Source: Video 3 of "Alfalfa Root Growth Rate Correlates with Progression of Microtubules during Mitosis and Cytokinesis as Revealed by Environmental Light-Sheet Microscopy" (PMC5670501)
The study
The authors use light-sheet fluorescence microscopy for long-term live imaging of roots of transgenic alfalfa (Medicago sativa) plantlets derived from somatic embryos. They measure root elongation and follow microtubules in dividing cells of the epidermis and outer cortex of the root meristem.

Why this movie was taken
It is one of three example recordings of untreated roots, chosen from nine roots that were compared for growth rate. The plants carry 35S::GFP:MBD, GFP fused to the microtubule-binding domain of mammalian MAP4, so green reports microtubules, including the arrays of dividing cells. The single panel shows the apical part of one root, which grows vertically in solidified medium inside a chamber of liquid medium at 22°C. Z-stacks were taken every 5 min for 3 h (37 frames; clock in hours printed in the frames); the movie is probably a maximum intensity projection, but this is not stated for it. Scale bar 20 µm.

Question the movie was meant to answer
How much does this root elongate or move over the recording, and what do the labelled microtubules in its cells do meanwhile?

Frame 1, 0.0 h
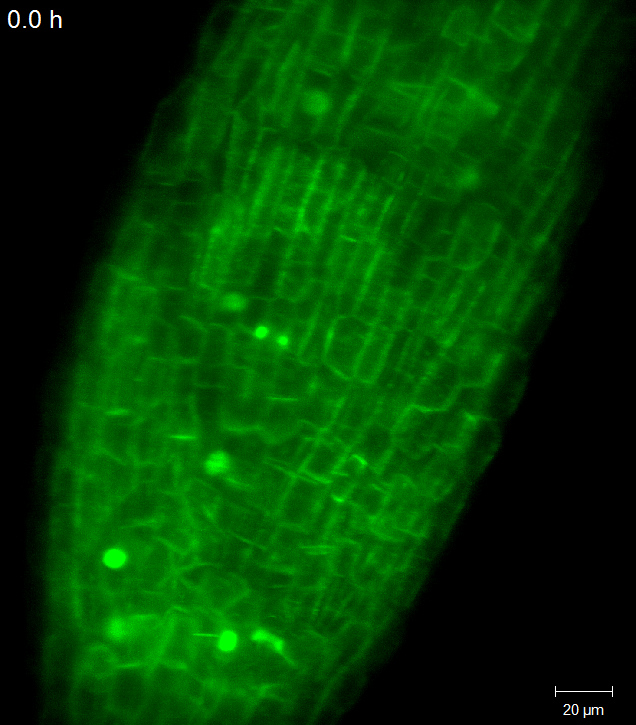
This is the growing end of an alfalfa root, tapering toward a tip that probably lies just beyond the field. Meristem cells divide mostly across the root axis, adding cells to long files. Expansion of those cells, strongest farther back in the elongation zone, pushes the apex forward through the medium.

GFP:MBD binds along microtubules, so it should reveal two kinds of array. In interphase, cortical microtubules line the membrane and guide cellulose deposition, favouring lengthwise growth. In division, they are rebuilt into a preprophase band, a spindle and then a phragmoplast that assembles the new wall. The recording asks how far an untreated root advances in 3 h and whether these arrays keep turning over.

At the start, the reporter outlines box-like cells in files, elongated farther from the tip and shorter and less regularly arranged toward it, as expected for a meristem. Several short, sharp transverse bars, roughly a cell wide, are probably phragmoplasts or preprophase bands seen edge-on; one frame cannot separate them. The compact, very bright bodies near the apex, up to about 8 µm across, are ambiguous: condensed mitotic arrays, reporter-filled nuclei or damaged cells. Mitotic arrays should reorganise within tens of minutes, whereas inert bodies should simply travel with the tissue.

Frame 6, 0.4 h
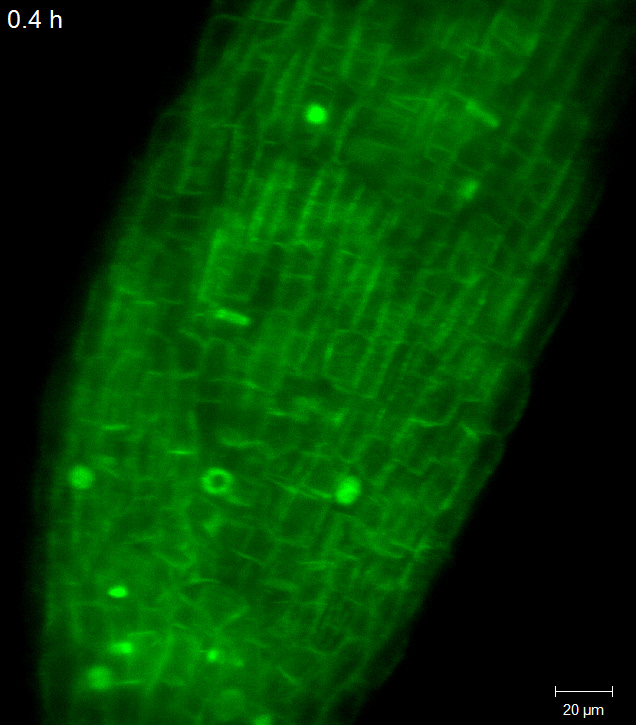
Meristem cells are running through mitosis and cytokinesis without synchrony, and most of the bright bodies prove to be dynamic division arrays rather than inert or damaged material. One diffuse body in mid-meristem, probably a spindle, gives way to a short transverse bar that lengthens to about 12 µm, as expected of a phragmoplast seen edge-on, laying its cell plate outward. Another condenses, broadens and opens into a ring by 0.4 h, probably a phragmoplast seen face-on: its central microtubules disassemble where the plate has formed, while new ones assemble at the rim.

Level with this ring, across the midline, one cell enters mitosis. Two bright spots about 15 µm apart along the root axis fade as a faint ring appears between them at 0.2 h, and by 0.3 h a compact body replaces it: probably a preprophase band cut in section, then a perinuclear array, then a spindle. On the outer flank a second spindle-like body appears.

Nearer the tip, one body splits into two that separate to about 9 µm before one vanishes. With no bar appearing between them, they are more likely opposite edges of an expanding phragmoplast than anaphase half-spindles.

Some thin transverse bars barely change, favouring preprophase bands or cross-wall arrays over active phragmoplasts. They move tipward about 5 µm, consistent with growth, although drift could contribute.

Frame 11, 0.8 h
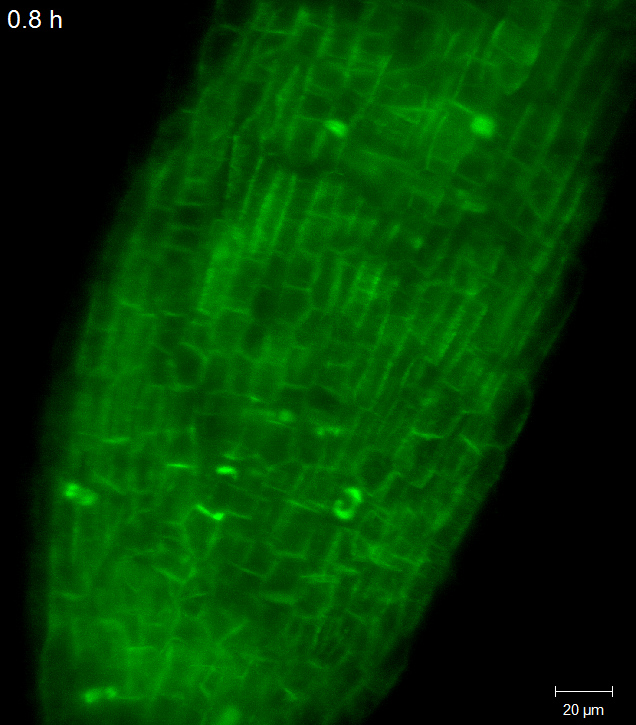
Several meristem cells now pass from spindle to phragmoplast and on through cytokinesis, confirming the earlier ring as a phragmoplast. That ring widens, loses its sides and leaves two arcs about 16 µm apart along the root axis, probably because it reached the side walls first while its other edges still add cell plate. Across the midline, the spindle that followed the paired spots condenses and then opens into a second ring by 0.8 h, its own phragmoplast. In an outer-flank cell and one nearer the tip, a diffuse spindle-like body splits along the root axis, condenses within about 5 min, then broadens crosswise and clears in the middle: probably anaphase half-spindles, then a young phragmoplast.

Farther from the tip, one phragmoplast lengthens to about 17 µm and loses one end before the other, suggesting the plate meets opposite walls at different times. The mid-meristem bar thins from its centre and vanishes, so that division is probably finishing. Another transverse bar fades and a compact body replaces it, plausibly a preprophase band giving way to a spindle.

Cross-walls advance nearly another 5 µm near the tip and about 4 µm farther back, so division and forward movement continue together.

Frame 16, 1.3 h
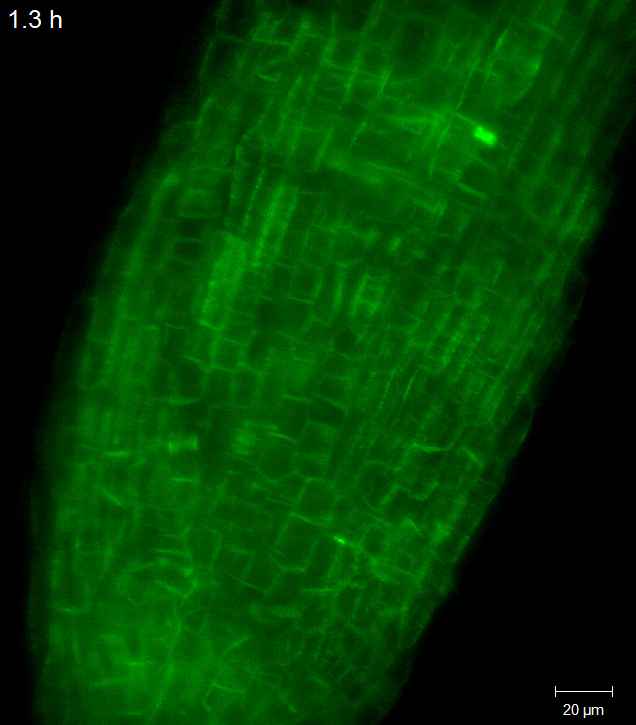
A cluster of meristem divisions reaches the end of cytokinesis, while at least one cell farther from the tip begins it. The first ring loses its lower arc by about 1.0 h, and its upper arc shrinks to a spot that is gone by 1.3 h. In the second ring, across the midline, two arcs separate from about 8 to 15 µm over roughly 20 min. They end close to where the paired spots would have been carried by tissue movement, so this plate probably grows to the site its preprophase band had marked; such bands are known to delineate the division plane (PMC4410512). One arc fades first, leaving a trace of the other at 1.3 h. Both pairs separate along the root axis, so both plates are probably longitudinal, placing daughters side by side or one beneath the other. The outer-flank pair also separates and vanishes.

Farther back, a compact body shifts sideways several micrometres, then disappears: probably a phragmoplast edge reaching a wall. Its diffuse neighbour, probably a spindle, holds for at least 20 min, then condenses into a crosswise body, probably a young phragmoplast.

A new band with brighter sides persists in mid-meristem, perhaps a preprophase band. Only about two spindles or phragmoplasts remain in view at 1.3 h, against roughly ten at 0.3 h, so division here is in a lull.

Cross-walls advance nearly 5 µm near the tip but about 4 µm farther back, so the field itself probably expands while most of the push comes from behind it; drift remains possible.

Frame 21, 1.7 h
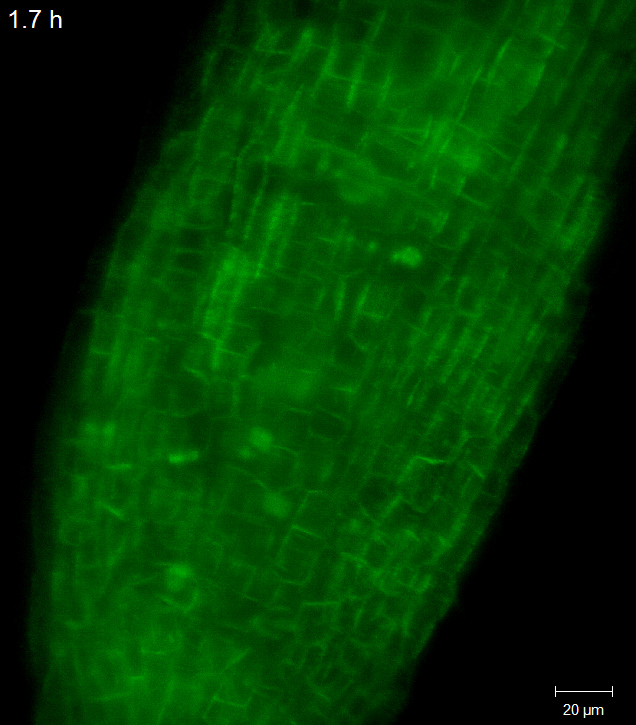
Division in the meristem restarts after its lull, with one cell entering mitosis as another finishes cytokinesis. In the first, microtubules form a ring about 11 µm across around a dark centre, probably a perinuclear array in prophase. Within about 5 min the ring gives way to a compact body that then holds for at least 15 min. This abrupt switch fits nuclear envelope breakdown and spindle assembly, followed by slower chromosome alignment.

Farther from the tip, the two-lobed phragmoplast broadens crosswise and splits into spots roughly 8 µm apart. One vanishes first and the other soon after, again suggesting the plate meets opposite walls at different times.

Toward the tip, three rounded bodies emerge by 1.7 h, probably new spindles. The mid-meristem band narrows without lengthening, as a maturing preprophase band would, although a late phragmoplast remains possible. On the outer flank, a pair of spots on opposite side walls grows brighter and shorter along the root axis, probably a second preprophase band, seen in section as it narrows.

Walls advance about 4.5 µm nearer the tip and 3.6 µm farther back, so expansion within this field again contributes.

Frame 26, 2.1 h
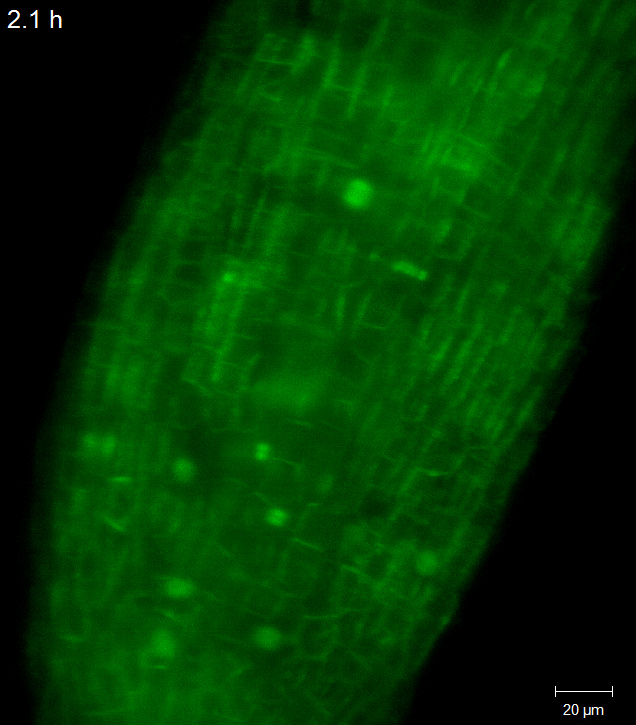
Several neighbouring meristem cells enter mitosis as others exit it, so division intensifies locally. In mid-meristem, the narrow band fades over about 10 min, and a compact body, probably a spindle, forms across the plane it occupied. That order strongly favours a preprophase band over a late phragmoplast: its microtubules disassemble as the spindle is built. The band had been visible for almost an hour, whereas its replacement takes only 5–10 min. The paired side spots on the outer flank persist meanwhile.

Farther from the tip, a compact body briefly separates into two lobes, probably anaphase, then becomes a crosswise phragmoplast within about 10 min. It reaches roughly 12 µm by 2.1 h, with a brighter end as microtubules begin to concentrate at the plate's margins. A diffuse patch above it condenses within 10 min into a bright, probable spindle that then persists.

Two mid-meristem spindles hold for about 20 min, then turn small and bright together, probably late anaphase or young phragmoplasts. Three more probable spindles appear nearer the tip. Cells there and in mid-meristem advance another 4–5 µm, so mitosis does not visibly slow growth.

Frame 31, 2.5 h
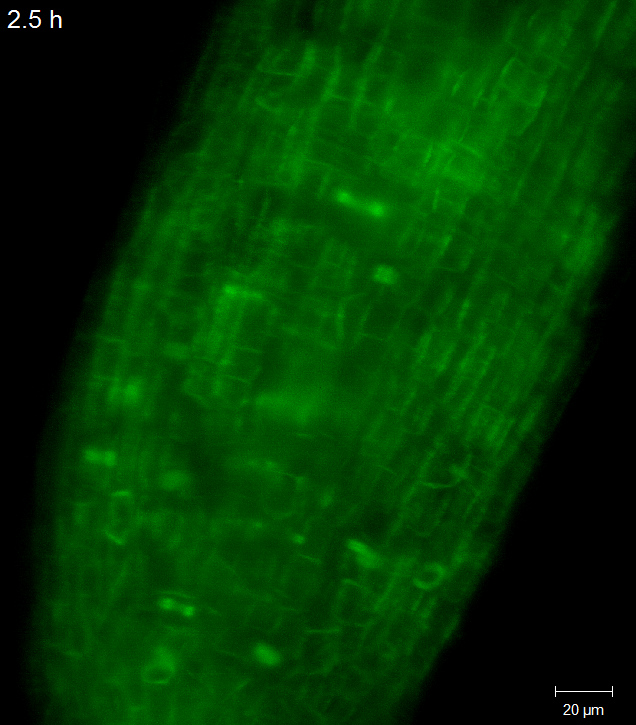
The cohort that entered mitosis now moves together through cytokinesis. Farthest from the tip, the bright spindle stretches slightly along the root axis, flattens crosswise within about 10 min, then lengthens to about 18 µm as microtubules concentrate at both ends, where the cell plate is still growing. Nearer the tip, another spindle separates into two lobes, collapses into a crosswise bar and clears at its centre. On the opposite flank, a compact body opens into a ring about 10 µm across, probably the same expanding phragmoplast array seen nearly face-on.

The two mid-meristem bodies become paired spots and fade almost completely within about 25 min, supporting late anaphase or young phragmoplasts. Farther back, the 12 µm phragmoplast vanishes within roughly 10 min, while a neighbouring ring becomes a compact body, probably prophase giving way to a spindle.

Structures advance about 5–6 µm near the tip and 3–4 µm farther back, again suggesting some expansion within the field.

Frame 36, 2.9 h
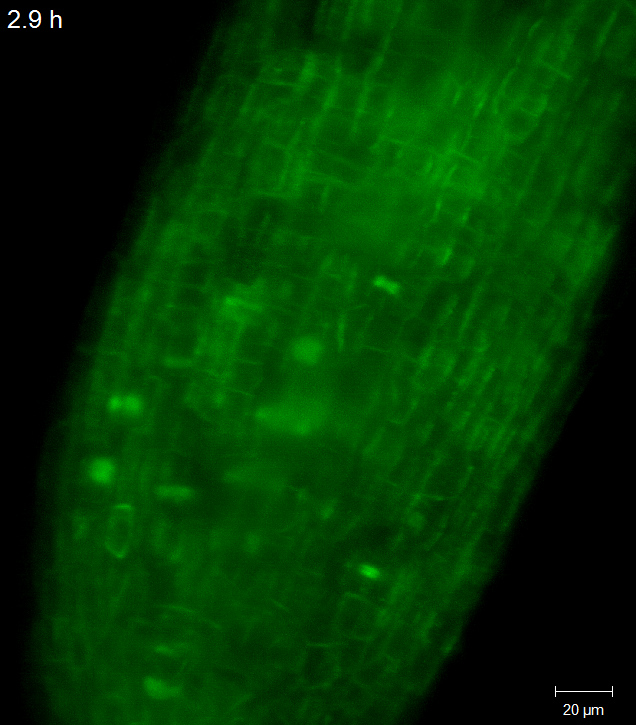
Overlapping waves of division continue: the earlier cohort completes cytokinesis while neighbours enter mitosis. The 18 µm phragmoplast farthest back loses one end, then the other, within about 10 min, while the opposite-flank ring breaks into arcs that separate along the root axis and fade over about 20 min, as expected when expanding phragmoplasts meet parent walls.

Below the vanished array, a spindle stretches along the root axis and becomes a crosswise bar within about 10 min: probably anaphase, then phragmoplast assembly. Two cells nearer the tip make the same switch. One is the mid-meristem cell whose preprophase band disappeared near 1.9 h: after about 40 min with a spindle that tilted and broadened, it forms a bar reaching about 13 µm, within some 2 µm of where its band would now lie.

On the outer flank, the paired side spots, present since about 1.4 h, give way within about 10 min to caps of signal on either side of their plane, then a compact body: probably a preprophase band lasting about an hour before yielding to a spindle. Mid-meristem and near the tip, rings become rounded bodies, again suggesting spindle assembly.

Cells advance about 5 µm near the tip and 3–4 µm farther back. Summed, near-tip movement is roughly 35 µm in 2.9 h, about 12 µm/h, although drift may contribute.

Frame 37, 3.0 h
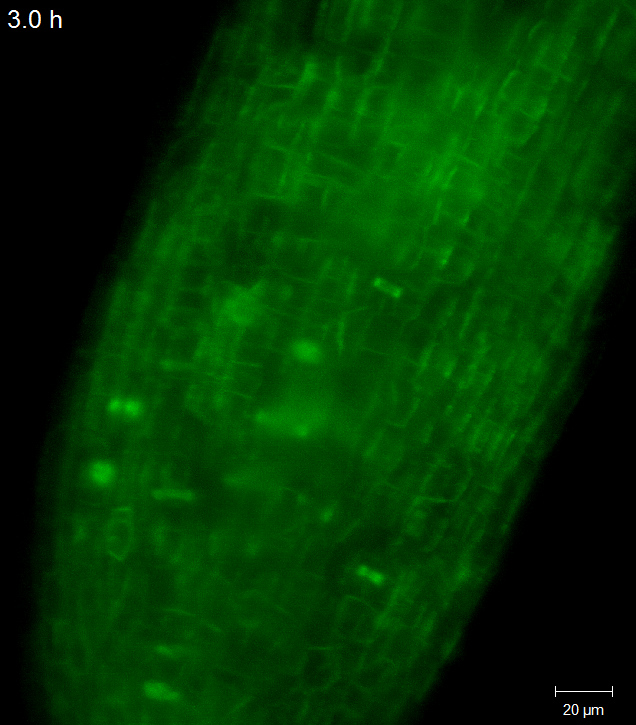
Phragmoplasts are moving from assembly to outward expansion as the recording ends. Two young arrays, one farther back in the meristem and one nearer the tip, change within about 5 min from filled, crosswise bodies to pairs of bright ends roughly 10 µm across with a dimmer centre. Microtubules are probably depolymerising behind the finished part of the cell plate and assembling at its margin. The 13 µm bar reaches about 15 µm and thins, while a fading bar farther back keeps only one end, again suggesting that its plate meets opposite walls at different times.

One mid-meristem body that was still a ring about 10 min earlier becomes more compact and wider crosswise. That is early for anaphase, since other spindles here hold for 20 min or more, so the spindle is probably still assembling. Farther back, a bar gives way to a diffuse rounded patch, possibly a preprophase band yielding to a spindle. The outer-flank spindle barely changes, and neither do paired side spots just above it, probably another preprophase band.

Cells advance about 1 µm more, bringing near-tip movement to roughly 36 µm in 3 h. Divisions continue during this steady advance, although elongation cannot be fully separated from drift: tissue moves some 20–30° off the line of most of its files, so part of the shift is sideways.

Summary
A root meristem supplies cells by continual division, while cell expansion drives the apex forward. This root did both for 3 h. In its epidermal and outer cortical files, cells rebuilt their microtubules from interphase cortical arrays into division arrays. GFP:MBD showed apparent preprophase bands that lasted up to about an hour, then gave way to spindles within 5–10 min. Spindles usually held for 20–30 min, once about 40 min, and became phragmoplasts that cleared in the middle, grew outward and vanished, often within 20–30 min. Two cells could be followed almost from band to cell plate. One lost paired band spots at 0.2 h, had a spindle at 0.3 h and a ring-shaped phragmoplast at 0.8 h, and nearly finished by 1.3 h. The other kept a band from about 0.9 to 1.8 h, then a spindle, then a crosswise phragmoplast from about 2.8 h. Division came in waves: roughly ten spindles and phragmoplasts were in view at 0.3 h, about two at 1.3–1.4 h, and eight or nine near 2 h. Meanwhile, cells near the tip advanced about 34–36 µm, with no obvious pause.

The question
The movie answers this partly. Tissue near the tip moves about 34–36 µm between 0.0 and 3.0 h, roughly 12 µm/h, and steadily. In the paper's other two example roots, tissue moves about 10–12 µm/h in one and 40–50 µm/h in the other, so this root is at the slow end. This is movement rather than a direct measure of elongation: the tip is outside the field and there is no fixed reference. It also runs some 20–30° off most cell files, so bending, sideways drift or growth of an older, more upright part of the root contributes. The microtubule part is clearer. Division arrays form, reorganise and disassemble throughout, best seen in the 0.4 and 0.8 h rings, the 2.5 h long phragmoplast and the 3.0 h double-ended arrays. Interphase cells keep signal along their files, although tissue brightness falls by about a fifth, probably through bleaching. Stage names remain inferred, because chromosomes and cell plates are unlabelled.

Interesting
First, movement rises along the field, from about 9 µm/h farthest from the tip to nearly 12 near it, and this difference recurs throughout. Expansion inside the field therefore probably supplies about 3 µm/h, with most push coming from behind. I am fairly sure of the gradient, less of the split between growth and drift; tracking walls in 3D against beads embedded in the medium would separate them.

Second, plates seem to arrive where bands had been. In the first followed cell, the phragmoplast edges ended within about 2 µm of the earlier band spots, after correcting for tissue movement; in the second, the bar formed close to its band's plane. This fits the known role of the preprophase band (PMC4410512), but two cells are few. Several phragmoplasts also lose one end before the other, perhaps because the nucleus or spindle lies off-centre. A cell-plate or membrane marker, imaged every 30–60 s in 3D, would test both.

Third, at least three ring-shaped phragmoplasts open into arcs that separate along the root axis, suggesting longitudinal divisions that add files or layers, which a growing apex needs to stay wide. Divisions also cluster in time, with a lull between two busy periods. The rings are fairly secure, their exact planes less so, and the clustering could be chance. 3D reconstruction would establish the planes; mapping divisions across all nine roots against randomised times and positions would test clustering.

